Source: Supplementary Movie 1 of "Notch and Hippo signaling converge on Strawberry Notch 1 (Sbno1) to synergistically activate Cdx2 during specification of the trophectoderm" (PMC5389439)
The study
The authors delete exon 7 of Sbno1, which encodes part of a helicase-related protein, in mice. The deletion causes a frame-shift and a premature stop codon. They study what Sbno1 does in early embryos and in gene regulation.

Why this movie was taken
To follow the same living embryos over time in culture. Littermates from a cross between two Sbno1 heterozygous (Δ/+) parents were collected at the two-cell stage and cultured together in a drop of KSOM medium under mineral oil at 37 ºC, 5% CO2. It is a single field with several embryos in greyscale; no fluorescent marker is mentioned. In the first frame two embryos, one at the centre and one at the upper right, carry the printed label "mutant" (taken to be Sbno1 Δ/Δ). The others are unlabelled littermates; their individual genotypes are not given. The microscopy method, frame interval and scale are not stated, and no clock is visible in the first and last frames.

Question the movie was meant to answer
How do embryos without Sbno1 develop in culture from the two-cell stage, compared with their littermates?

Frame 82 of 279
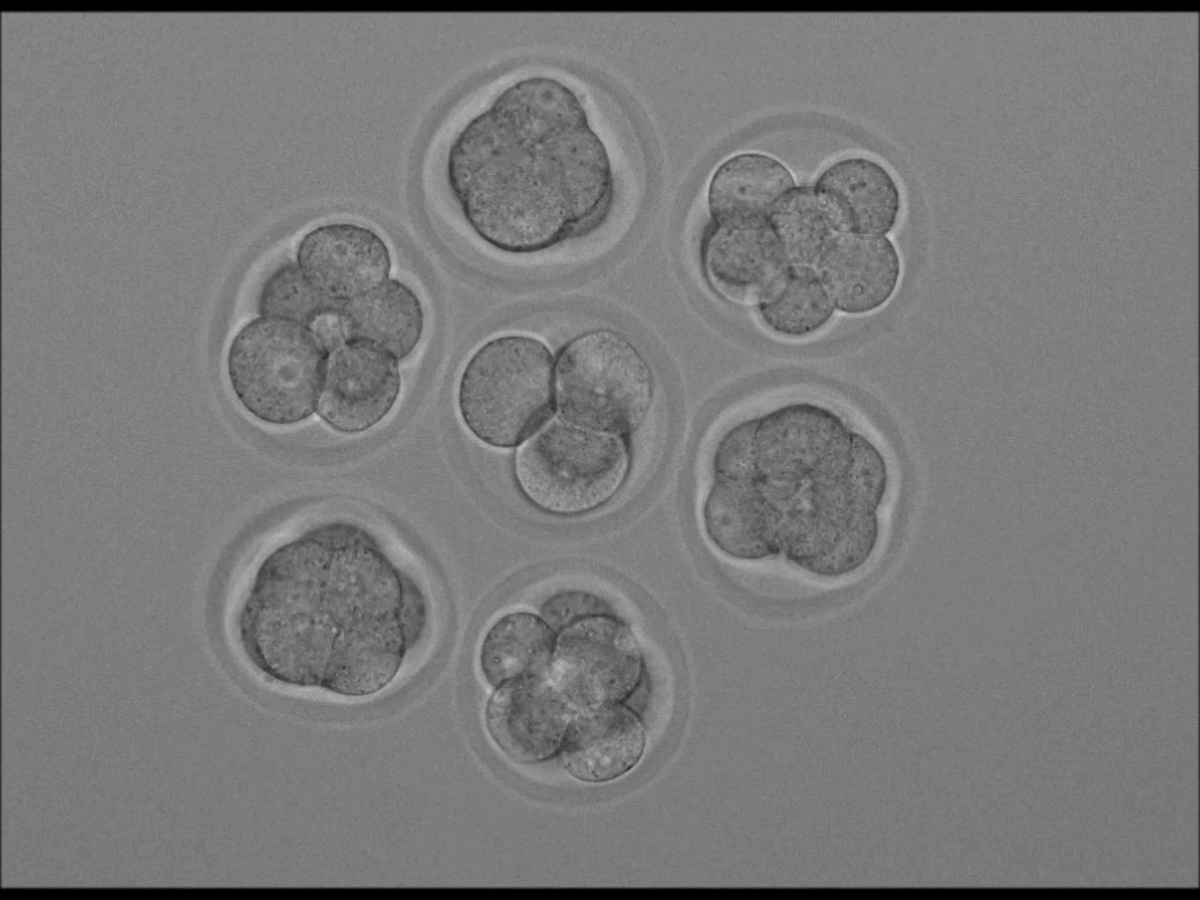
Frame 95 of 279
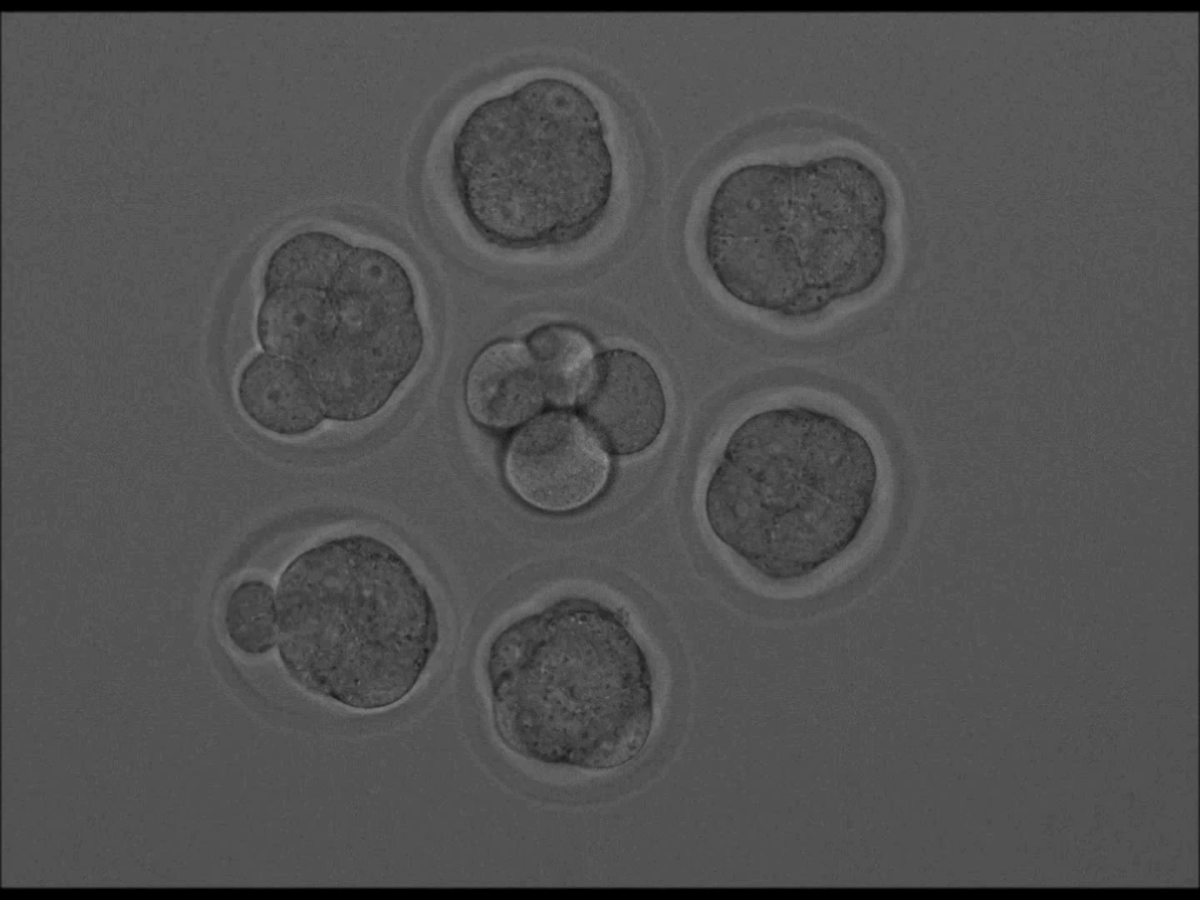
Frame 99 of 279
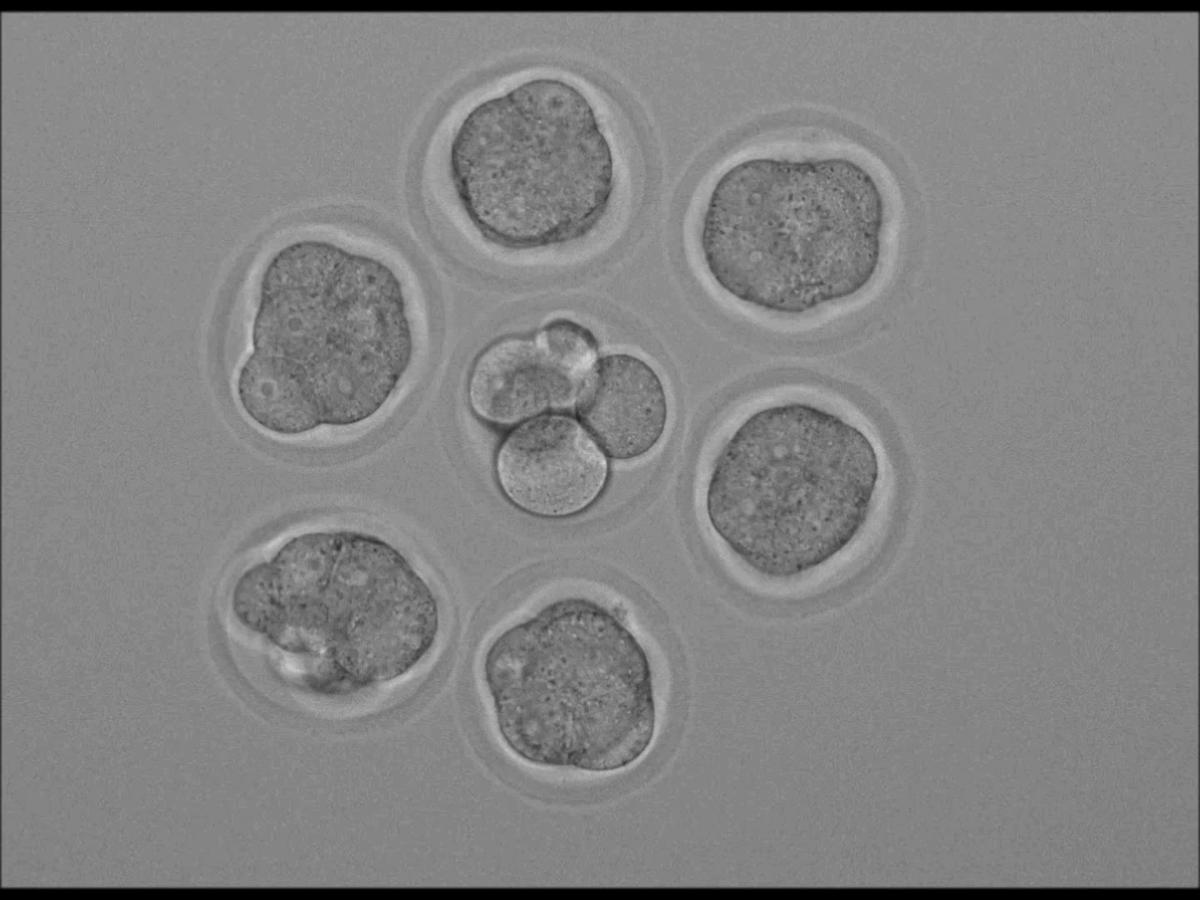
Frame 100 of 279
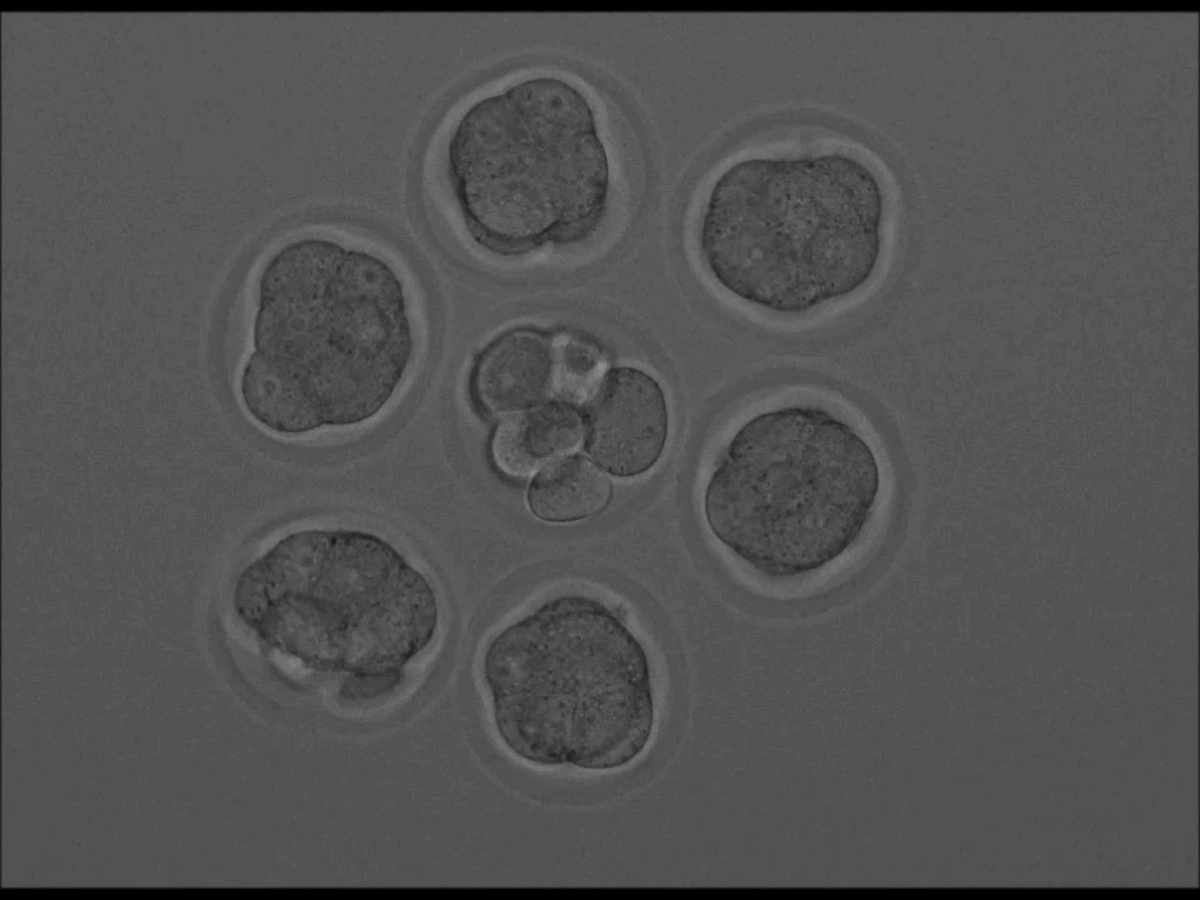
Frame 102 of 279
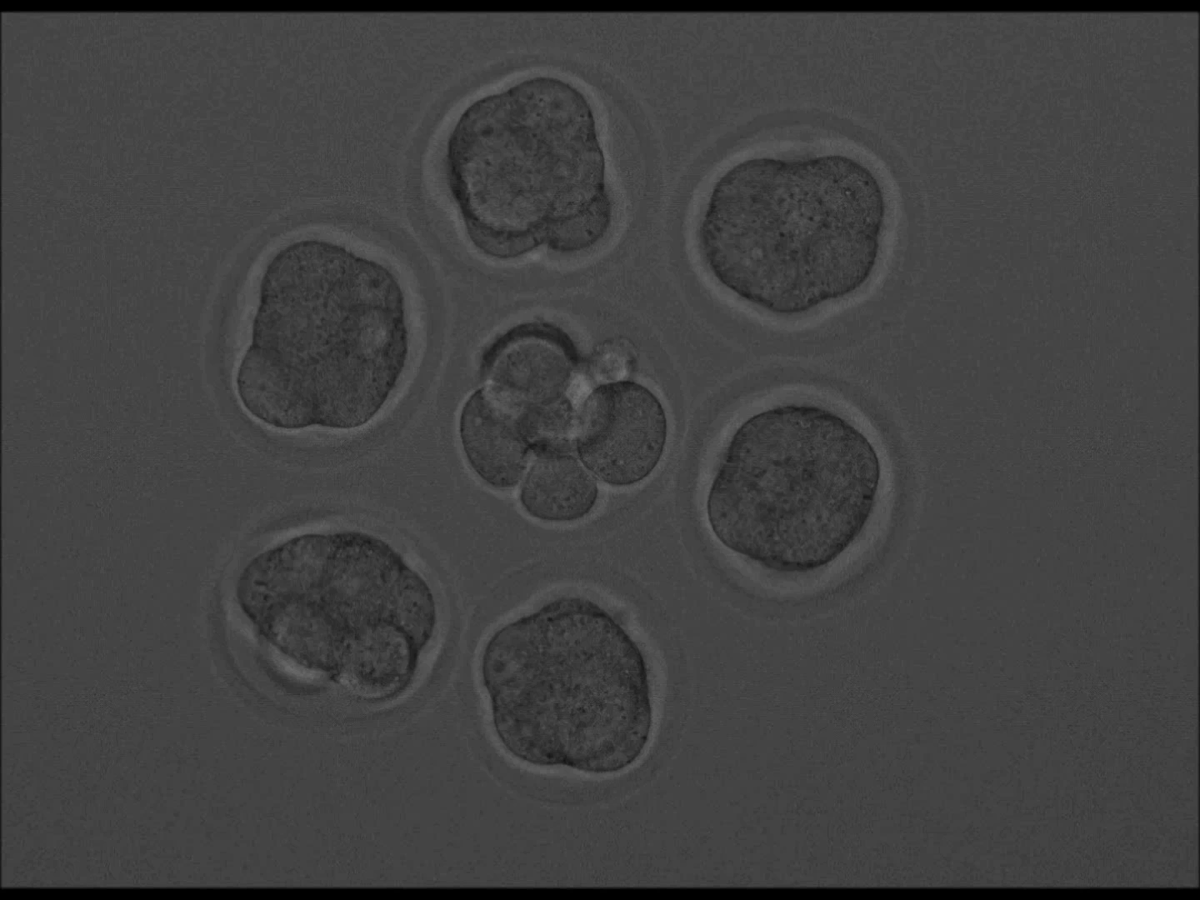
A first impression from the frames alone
Transient pale spot in a mutant may be an aborted blastocoel rather than a simple failure to start one. The summary, not the contact sheets shown here, reports a small pale spot at 199 to 211 that never enlarged, followed by fragments from about 217. Arithmetic on the notes: the first and last littermates took very roughly 90 to 120 frames from the start of third cleavage to a cavity, which would predict about 178 to 208 for this mutant. The spot overlaps that window. Inference: fluid pumping may have begun but leaked or stopped, pointing to sealing or pumping rather than absence of trophectoderm fate. A vacuole, dying cell or intercellular gap would look similar.

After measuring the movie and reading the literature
Pale "cavity" is probably a loose body overlapping
In one Sbno1-mutant mouse embryo, a brief pale spot that could pass for a failed fluid cavity is most likely a small round body, loose beneath the embryo's shell, that moved over or under the embryo and came out again at its edge.

What cannot be tested comes first: the movie is a single plane without a membrane or fluid dye, so depth cannot be measured. The case rests on one episode in one embryo.

A mouse morula becomes a blastocyst by pumping fluid into a sealed space. The first reader saw a pale spot in the central Sbno1 mutant at frames 199-211 and proposed that pumping had begun and then failed.

The spot is real: 13 of 13 frames show a pale disc within the embryo outline, its core 24-36 px wide, 1.14-1.32 times the embryo median, and not growing. Its location inside the embryo is what fails. In 188-195 a round body about 40 px wide lies outside, under the zona. At 196-198 it crosses the margin. During 199-211 no such body is outside, and the pale spot is present. At 212-215 the ringed disc straddles the edge, and from 216 it is outside again. Its distance from the embryo centre goes from about one embryo radius to 0.63-0.81 and back to 1.1. A similar episode seems to occur in this embryo at 106-138, before any cavity is due.

Several points go against the reading or limit it. The body jumps 52 px between 195 and 196 as the embryo turns, so identity there is inferred. The spot is blurred at 199-202, and its core is smaller than the body outside. Automatic tracking failed, and the track is hand-marked. Lack of growth is weak evidence: all 5 of 5 littermates form a sharp cavity within about 4-10 frames of the first pale pocket, but one also had a second small pocket at 171-177 that vanished without growing. The timing argument is weak too: littermates take 80 to 132 frames from third cleavage, so the predicted window spans some 50 frames.

I put an overlapping perivitelline body at about 93% and an aborted blastocoel at about 3%. Whether the body is a polar body or a shed fragment is untested. The other labelled mutant, viewed in every frame from 156 to 235, shows no isolated transient spot, though debris hides its interior from about 220; it does show a shed body overlapping its edge at 198-203. A vague paleness at 222-236 in the central mutant is unidentified.

The paper reports compaction, no blastocoel, then fragmentation, and Fig. 1h shows no cavity at its four times. Collapsing cavities are known after Cdx2 depletion (PMC2954319), so the idea was reasonable, but this movie does not show one. The result is ordinary: an optical overlap that should not be scored as a cavity.

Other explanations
1. Aborted blastocoel or microlumen, about 3%. For: falls in a broad predicted window (168-220); small, brief pockets do occur in a littermate (bottom-left, 171-177). Against: a matching body enters just before and leaves just after, and is absent outside in between (13 of 13 frames).
2. A body inside the embryo extruded at 212-216, about 2%. For: it does leave. Against: this needs the outside body of 188-198 to vanish at the same place and time.
3. Vacuole or nucleus in a blastomere, about 1%. Against: the disc leaves the embryo intact.
4. Focus or exposure flicker, under 1%. Against: 13 normalised frames with coherent motion.
A diffuse paleness at about 222-236 beside growing debris has no sharp boundary. Debris overlap or a dying cell is simplest, but it is unidentified.

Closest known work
Nearest opened: PMC2954319 (passages): maternal plus zygotic Cdx2 depletion; some mouse embryos start a cavity that collapses. This is the proposed phenotype in a real form; no cavity is demonstrated here.
PMC5389439 (source; opened): same mutant and no-blastocoel outcome; the spot is not mentioned.
PMC7813684 (passages): extruded cells and fragments in the perivitelline space of over 42% of expanded bovine blastocysts; same kind of object, other species, no mention in the passages read of mistaking one for a cavity.
PMC9337984 (passages): the second mouse polar body can move from its original position on the zygote near and after first cleavage; the paper is about cell-fate bias.
PMC11463960 (not opened; abstract opening only): mouse TEAD4 loss prevents blastocyst formation; same class of block.
Left as new: nothing biological; only the correction that this spot should not be counted as a cavity.

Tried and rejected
Circular Hough tracking locked onto static texture and lost the body, so positions were hand-marked from gridded crops. A largest-pale-area detector did not separate known littermate cavities from halo and automatic cavity sizing picked embryo-edge halo; neither is used, so littermate growth is judged by eye. 'The spot does not grow, therefore not a cavity' was weakened after finding a non-growing pocket in the bottom-left littermate. Searches on polar-body movement, excluded cells, microlumens and Sbno1 embryos returned no title or opening describing this event.

